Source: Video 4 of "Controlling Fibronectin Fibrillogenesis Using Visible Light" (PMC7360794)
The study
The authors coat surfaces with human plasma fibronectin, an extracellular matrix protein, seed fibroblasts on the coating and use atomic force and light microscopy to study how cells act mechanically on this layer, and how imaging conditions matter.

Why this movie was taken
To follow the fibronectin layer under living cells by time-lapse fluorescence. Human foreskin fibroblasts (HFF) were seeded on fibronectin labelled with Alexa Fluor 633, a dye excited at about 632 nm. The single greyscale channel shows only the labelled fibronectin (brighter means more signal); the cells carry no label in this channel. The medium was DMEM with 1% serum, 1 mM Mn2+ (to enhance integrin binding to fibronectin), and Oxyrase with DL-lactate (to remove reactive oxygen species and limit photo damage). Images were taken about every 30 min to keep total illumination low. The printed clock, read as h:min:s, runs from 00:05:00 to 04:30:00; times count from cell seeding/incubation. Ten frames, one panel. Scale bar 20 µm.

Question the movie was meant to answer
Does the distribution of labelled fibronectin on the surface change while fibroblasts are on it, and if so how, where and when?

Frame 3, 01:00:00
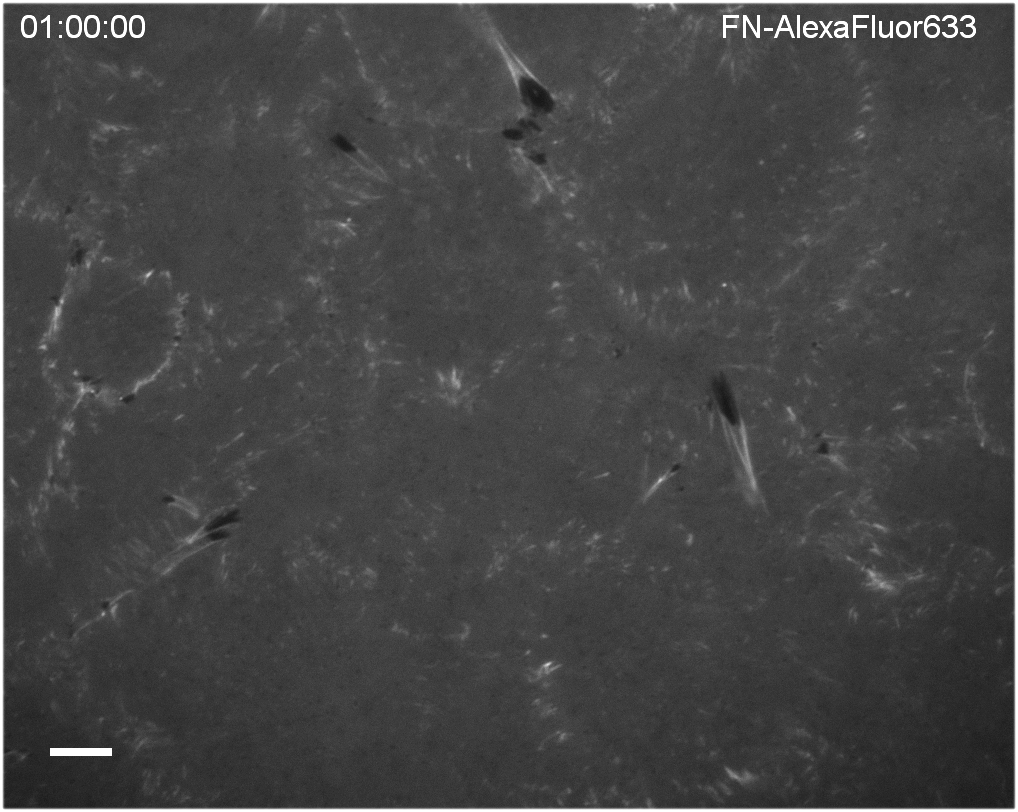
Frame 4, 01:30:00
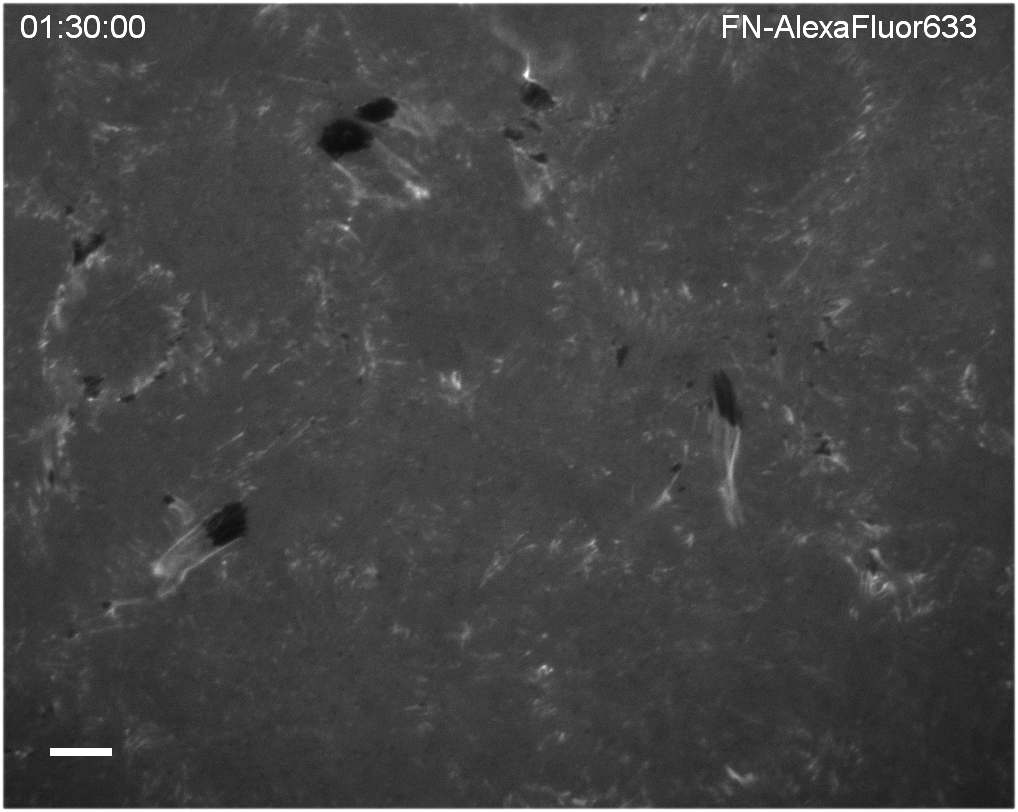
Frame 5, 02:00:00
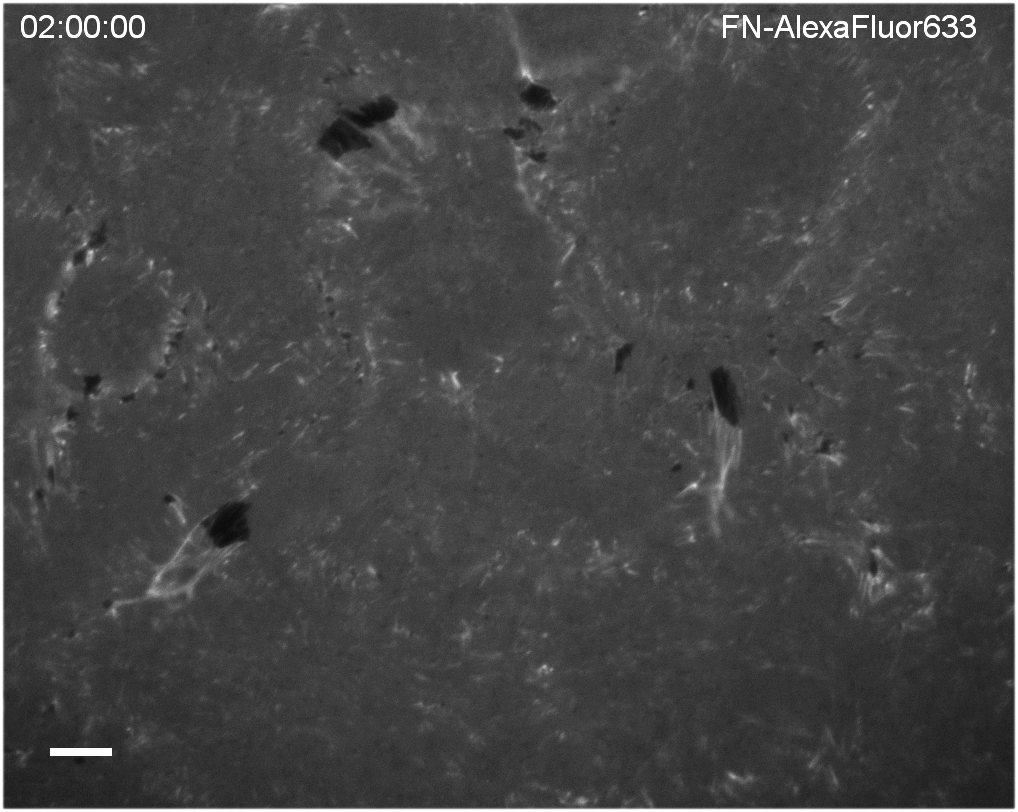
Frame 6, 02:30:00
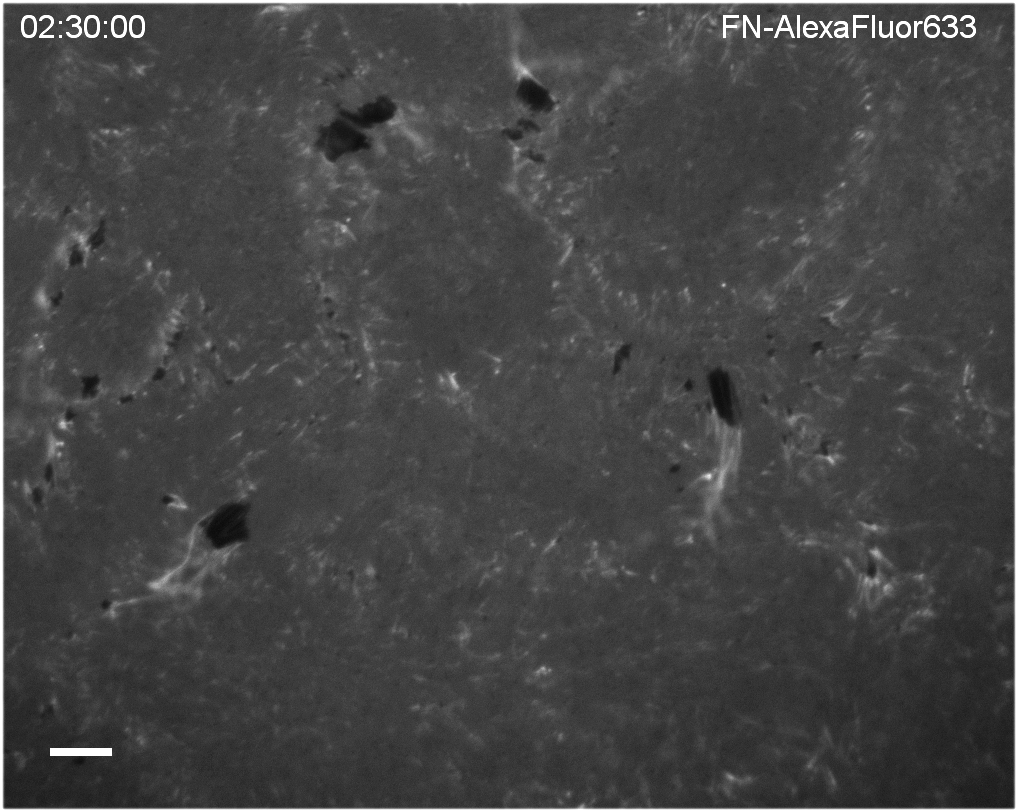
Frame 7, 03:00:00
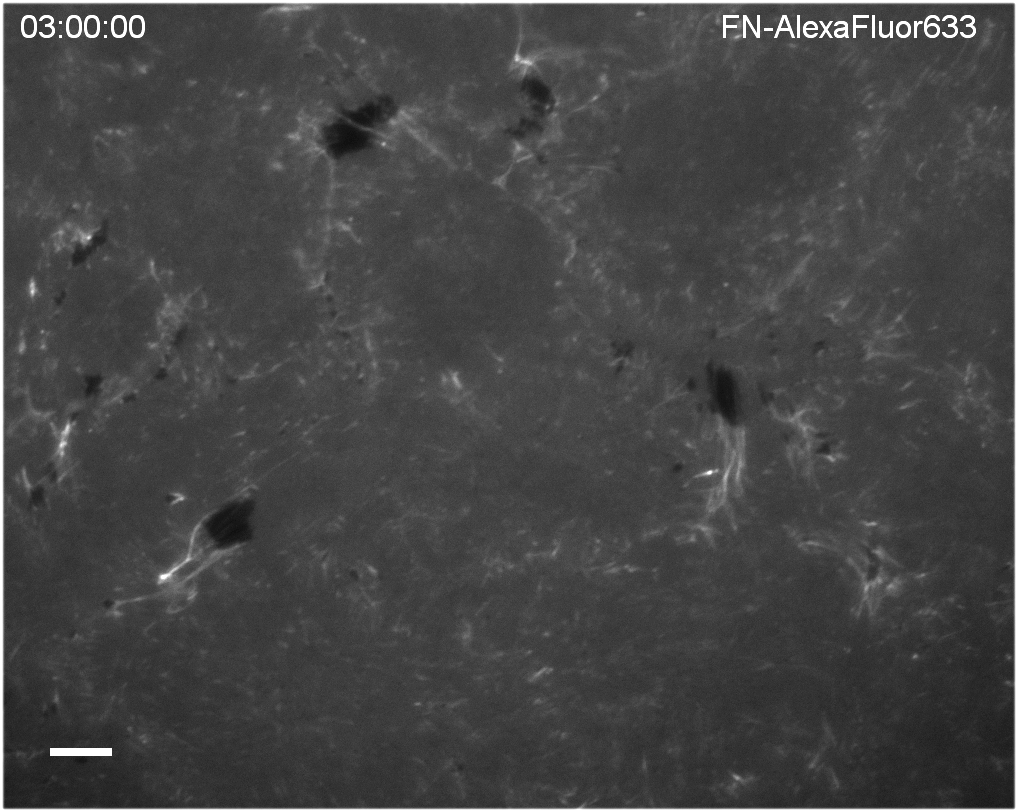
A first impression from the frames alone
A single fibronectin strand shortens stepwise into a compact bright clump beside its own hole, while the hole stays open. Seen: at 60 min a curved strand roughly 10 µm long (read from the contact sheet) leaves a small hole. It bends by 120 min, is shorter at 150 min, and from 180 to 270 min is a bright clump only a few µm across, still beside the open hole. The notes do not describe it. Inference: the cell lost or eased its grip and the stretched strand retracted to its remaining surface anchor, which makes this close to a natural release experiment. The shortening spans about 2 h, far slower than free elastic recoil (normally seconds), so it may reflect gradual slackening, continued compaction by a cell, or retraction in steps between frames. The cleared surface did not re-adsorb label, unlike the paired-pull hole.

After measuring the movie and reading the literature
One peeled fibronectin flap collapses beside its hole
At one of 33 holes torn in a fibronectin coating under unlabelled fibroblasts, a two-sided fibronectin flap swung round and, mostly within one hour, shrank from about 13 to about 6 micrometres into a brighter clump still attached beside its open hole.

What cannot be tested comes first. The cells are unlabelled, frames are 30 min apart and there is no z-stack, so why the fibronectin moved is inference. The other three movies cannot show the event.

What is seen is one event. Fibroblasts tear patches from the fibronectin coat. At a small hole near the large lower-left one, two bright limbs leave opposite sides and meet at a tip, so the object is a loop or flap, not a single strand. Its tip is about 12-13 µm from the hole until 120 min, 7.8 at 150, 6.6 at 180 and 5.4-6.4 later. This is one main collapse followed by a plateau, not steps over two hours; stricter thresholds make the decline more gradual. The tip also swings about 60 degrees. Area falls from 62 to 17 µm2 while the peak triples. Drift is at most 2 px and one pixel saturates. The hole keeps its width and dark floor, apart from one softer frame at 180 min.

How common is it? By one automatic rule on 33 persistent holes, adjacent bright material shortened lastingly at 7, but became a brighter clump only at this one. The holes share strands, so the count is approximate.

Was label conserved, as the reader's test asks? A fixed window shows no loss beyond noise: 235 at 90 min, 224 at 210 and 187 at 270, against a null spread of 64 and 87. But the test is weak. Losses up to about half would escape it, and masked signal falls by 8 to 44% depending on the mask. Compaction is clear; full conservation is not.

The likeliest cause is that a cell held the flap stretched, then eased or lost its grip, and the flap folded at its anchor. Dragging by a cell is a serious rival because of the sideways swing; partial cleavage and tilting are less likely but open. The argument that the shortening is too slow for elastic recoil fails, since quick recoils between frames give the same record.

The paper reports that cells remove fibrils after 60 min and leave dark areas. Figure 6B shows this field at 60 and 270 min, before and after the collapse, without comment. The full supplement text adds nothing on it. Recoil and up to 4-fold stretch of fibronectin fibrils are established (PMC8471655). What remains new is one small example in a flap peeled from a coat. Faster imaging with a cell label would decide between release and dragging.

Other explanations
1. Active compaction or re-pulling by a cell that keeps hold of the flap: about 25%. For: the sideways swing of about 60 degrees; strands at the large hole close by are being pulled over the same period. Against: no direct evidence, cells unlabelled.
2. Partial cleavage or uptake, with the rest compacted: about 12%. For: masked signal falls 8-44%. Against: net-window change is within the null spread, and rising peak shows that much material was concentrated rather than lost. Not excluded.
3. Tilt or curling out of focus, so only the projection shortens: about 8%. No z data. Against: the clump is sharp and brighter in frames of normal focus.
4. Drift, saturation or display scaling as the cause of the shape change: excluded; scaling does limit the intensity test.

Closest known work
Nearest opened: PMC8471655 (review, opened): cell-derived fibronectin fibrils stretch up to 4-fold and 'recoil after relief of mechanical stress'; a model gives a short and then a slower relaxation phase. Same: shortening after loss of tension. What is left as new: one example in a flap peeled from an adsorbed coat, folded at its anchor beside a hole that stays dark.
PMC7360794 (opened, source): same field, removal and dark areas reported; collapse not.
PMC12055646 (opened): tweezer stretching of cell-derived fibrils over seconds, viscoelastic; cites Ohashi 1999 for 4-fold stretch.
PMC3741624 (opened): stem cells pull and strain fibronectin fibrils; no flap collapse in the passages read.
Ohashi, Kiehart and Erickson 1999 (PMC26752): tried, not in the open collection; known only through the papers above and may already contain comparable events. Avnur and Geiger 1981: cited by the source, not read.

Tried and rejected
Rejected: drift, saturation and scaling as causes of the shape change; a single strand (two limbs); stepwise shortening over 2 h (one main fall, then plateau). Withdrawn from my first draft: that similar collapse is seen at 3-4 other sites by eye; the count gives 7 of 33 shortening but 1 of 33 brightening. Weakened: that label is conserved; the null spread is larger than the five control windows suggested, and masked signal falls. Automated tip distance failed at 180 min in a check because the soft frame lost the hole; a fixed centre was used in a check. Apparent hole shrinkage in thresholded area (5.9 to 2.9 µm2) is put down to blur from the bright clump, since vertical width is unchanged, so partial covering is possible but recoating is not shown. Mass balance: bright excess exceeds dark deficit about 3.6-fold over the field; diffuse thinning or normalisation may explain it, so no claim is made. Ten searches found no paper on collapse of a peeled fibronectin flap.

